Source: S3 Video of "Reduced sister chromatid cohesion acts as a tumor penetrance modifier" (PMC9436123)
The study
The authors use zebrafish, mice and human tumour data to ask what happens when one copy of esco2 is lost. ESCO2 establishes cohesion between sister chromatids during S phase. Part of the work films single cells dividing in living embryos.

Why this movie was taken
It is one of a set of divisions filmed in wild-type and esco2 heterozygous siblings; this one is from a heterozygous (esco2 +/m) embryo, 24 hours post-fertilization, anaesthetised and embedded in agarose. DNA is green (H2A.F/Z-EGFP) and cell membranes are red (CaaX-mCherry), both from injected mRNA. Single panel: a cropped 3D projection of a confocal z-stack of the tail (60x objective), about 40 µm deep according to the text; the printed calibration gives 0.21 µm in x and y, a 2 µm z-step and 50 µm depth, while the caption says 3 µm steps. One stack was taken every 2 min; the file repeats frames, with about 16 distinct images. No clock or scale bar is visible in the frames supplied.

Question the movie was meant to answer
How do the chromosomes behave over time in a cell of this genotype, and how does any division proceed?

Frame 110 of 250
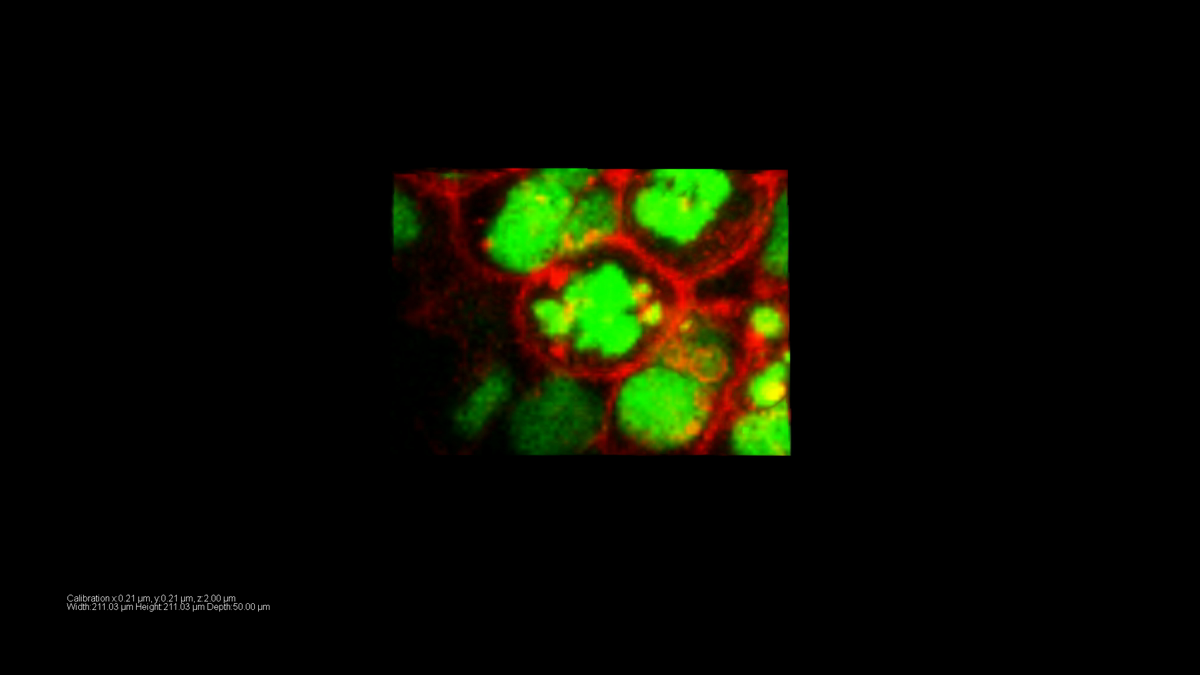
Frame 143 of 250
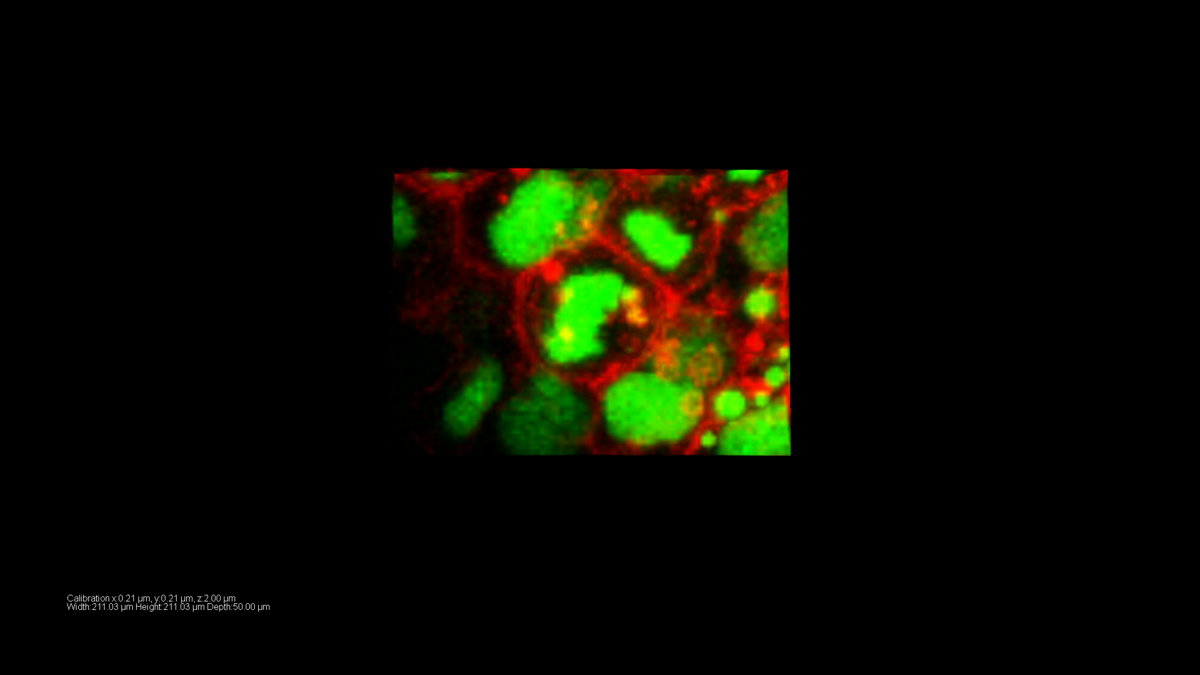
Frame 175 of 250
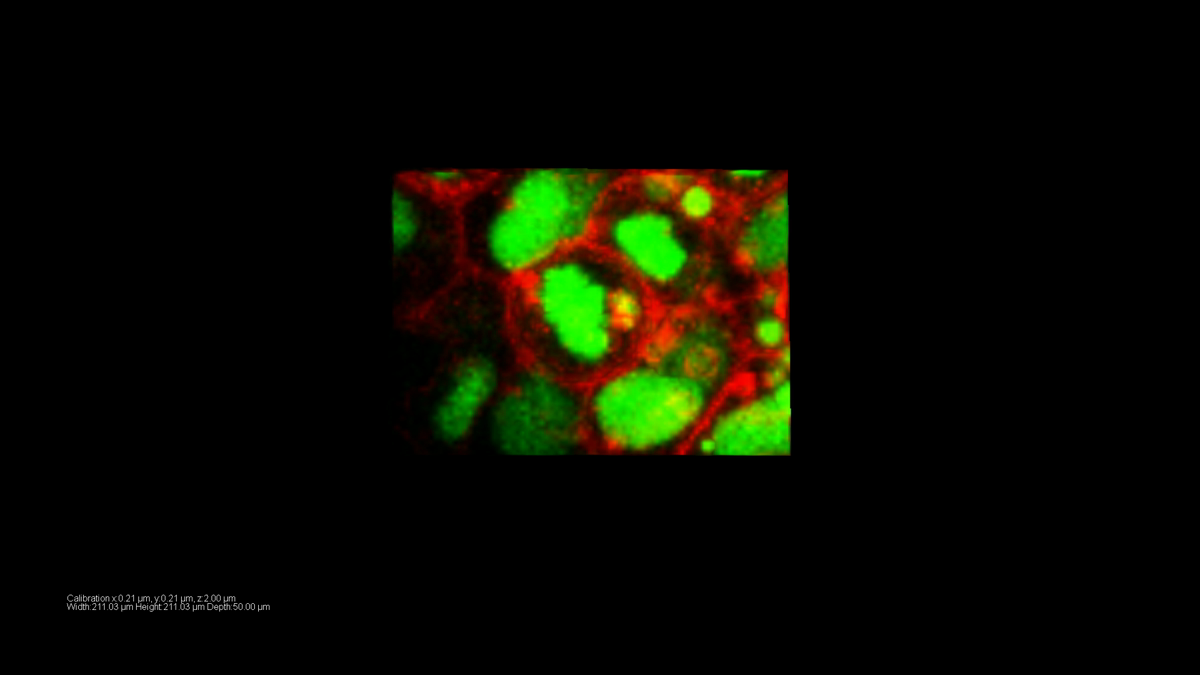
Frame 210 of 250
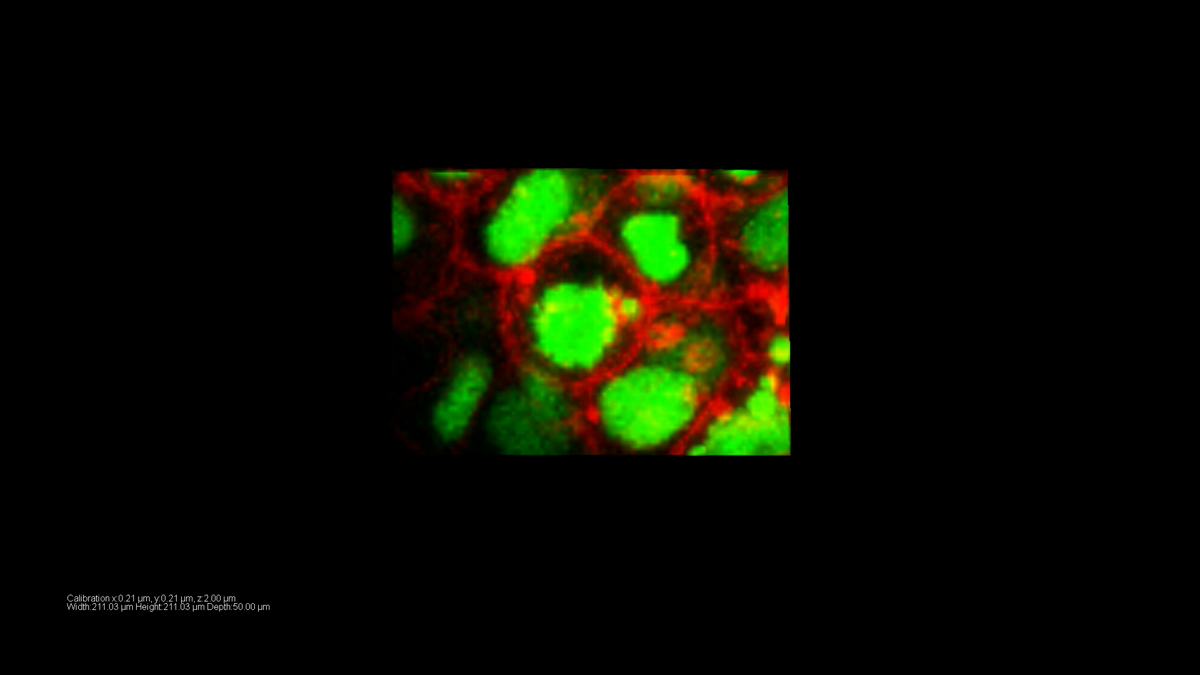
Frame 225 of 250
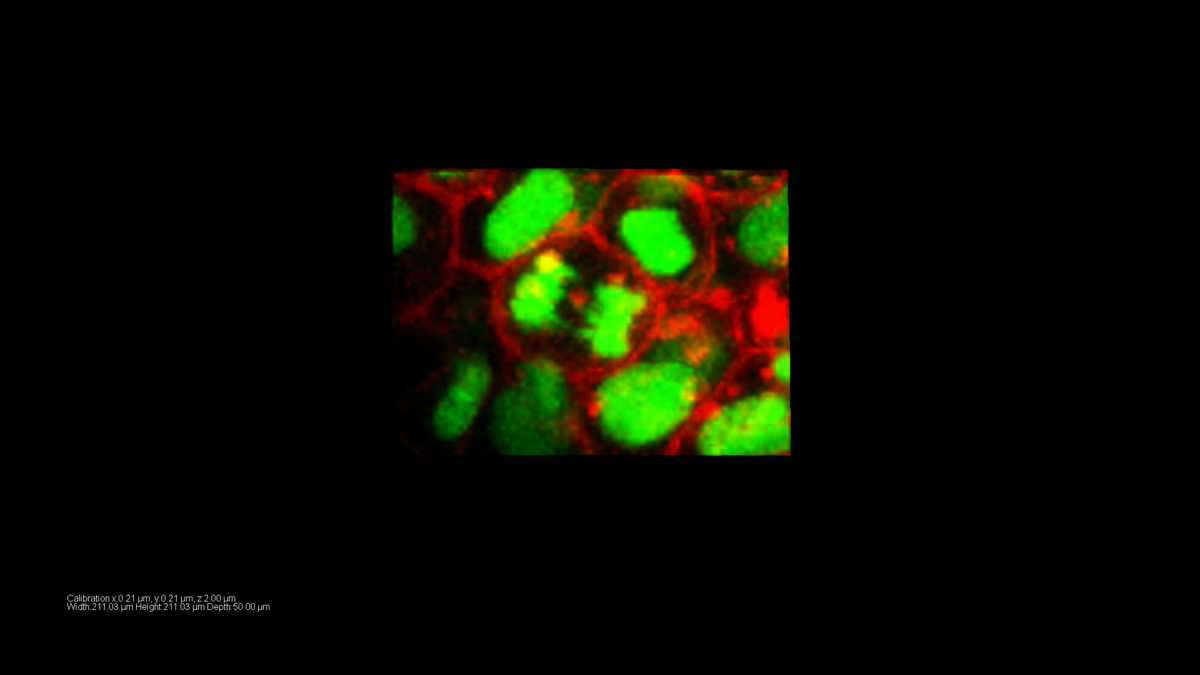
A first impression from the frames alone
Dual-marker material ends up with only one daughter chromatin set. Seen: the bodies stay on one side of the plate from 97 to 210, then appear as a knob on one of the two sets at 225-243. No matching histone-positive knob is clear on the other set. Inference: engulfed cargo may be inherited by one daughter, perhaps because it lies near one spindle pole. That daughter would alone carry foreign DNA and digestion load. The competing reading is a polar chromosome or micronucleus, which matters in an esco2 heterozygote. Presence outside the nucleus before breakdown favours debris but does not exclude a pre-existing micronucleus.

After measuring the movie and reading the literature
Debris-like bodies linger by one separating chromosome set
In one dividing zebrafish cell, bodies carrying both the DNA and the membrane label stay on one side of the chromosome plate before separation, but whether only one daughter then receives them cannot be shown from the two images that follow.

What cannot be tested comes first. There are no z-slices, no lysosome or kinetochore marker, and no images past early cleavage. Whether these bodies are inside the cell, what they are, and which daughter gets them are therefore inferences. The case is one cell, one division.

A dividing cell must pass anything it has swallowed to one daughter or both. The first reader saw bodies carrying both DNA and membrane label stay on one side of the plate and end with one chromosome set.

Before separation this largely holds. A strict detector finds a dual-label body off chromatin, right of the plate, in 7 of 7 distinct images from 113 to 213. Colour leakage does not explain it: off chromatin the bodies have G 208-230, while a red-only body in the same cell is mostly at 9-28. Left-sided bodies also occur, at 96 and 113 by the loose detector and as yellow foci over chromatin to 163, so 'one side only' is too strong.

After separation the claim is weak. The strict detector finds dual label in 0 of 2 anaphase images. A green knob is on the right set in both and keeps nearly the same offset while the set moves about 12 pixels. But the left set has a larger knob at 228 (429 against 110 pixels). At 246 its outer part is nearly pure red (G 52, R 230), so I read it as a red body over chromatin; saturation prevents proof. The right red patch also breaks up, from 973 to 333 + 151 pixels.

Engulfed debris is the likeliest reading, about 60%, because similar bodies lie in a granule-rich corner before the nucleus breaks down. Debris outside the cell, or a stray chromosome or micronucleus under a red vesicle, stay open; the paper reports more micronuclei in heterozygotes and congression defects in this division.

No lasting cluster appears in the five other movies (0 of 5), although the strict detector gives a single-image hit in two, S1 and S2. The passages and figures examined do not mention the bodies.

In dividing macrophage-like cells, engulfed beads go all to one daughter in 10% of cases, as chance predicts. So even a real one-sided outcome here would need no sorting mechanism. What remains is a caution, by inference: check the membrane channel before scoring small green bodies by a plate. I have no evidence that the authors miscounted.

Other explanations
1) Debris between cells or in an overlying neighbour, seen through the projection (about 20%). FOR: deep-stack projection; bodies start in a shared corner. AGAINST: inside the outline for 8 images; knob shifts with the set, not the neighbour.
2) Polar or uncongressed chromosome, or a micronucleus, with a red vesicle over it (about 20%). FOR: micronuclei about 6% in heterozygotes v 2%; caption reports congression defects; knob joins the set without a green gap at 246 (G 225-253) and loses strict dual colour in anaphase. AGAINST: dual label in 7 of 7 earlier images; several small bodies; similar bodies outside the cell earlier.
3) Active sorting to one daughter (below 5%, a sub-case of the best reading): one division cannot test it.
4) Display overlap of red on saturated green: explains the left knob well, not right-hand bodies off chromatin.

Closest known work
Nearest opened: PMC2535564, dividing macrophage-like cells with engulfed yeast or beads. Beads split by chance (10% all to one daughter); yeast went to one daughter more often, linked to phagosome fusion. Same: engulfed cargo at division. Differs: cultured phagocytes, known cargo, many divisions. PMC13522565 (opened by keyword): zebrafish embryonic epithelium engulfs apoptotic cells; the passages returned do not treat inheritance at mitosis. Abstracts only: PMC8836802 (lysosomes), PMC1750924 (aggregates) and PMC10307639 (micronuclear fragments to one daughter; both). Left as new: at most one possible embryonic example, unproven.

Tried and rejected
Checks used wrong crops and are not used. Bleed-through was tested with the red-only body and rejected. The left knob at 228 as a matching dual-label body is mostly, not fully, rejected. DNA content was not estimated because green is saturated. The first hand point on the right knob at 228 (G 73, R 155) lay at its edge; the line profile replaced it. The loose detector was rejected as evidence of repeats: it also fires in S1, S2, S5 and S6. Plate centres were set by hand in all movies. Areas are screen pixels; the render's scale is unknown.

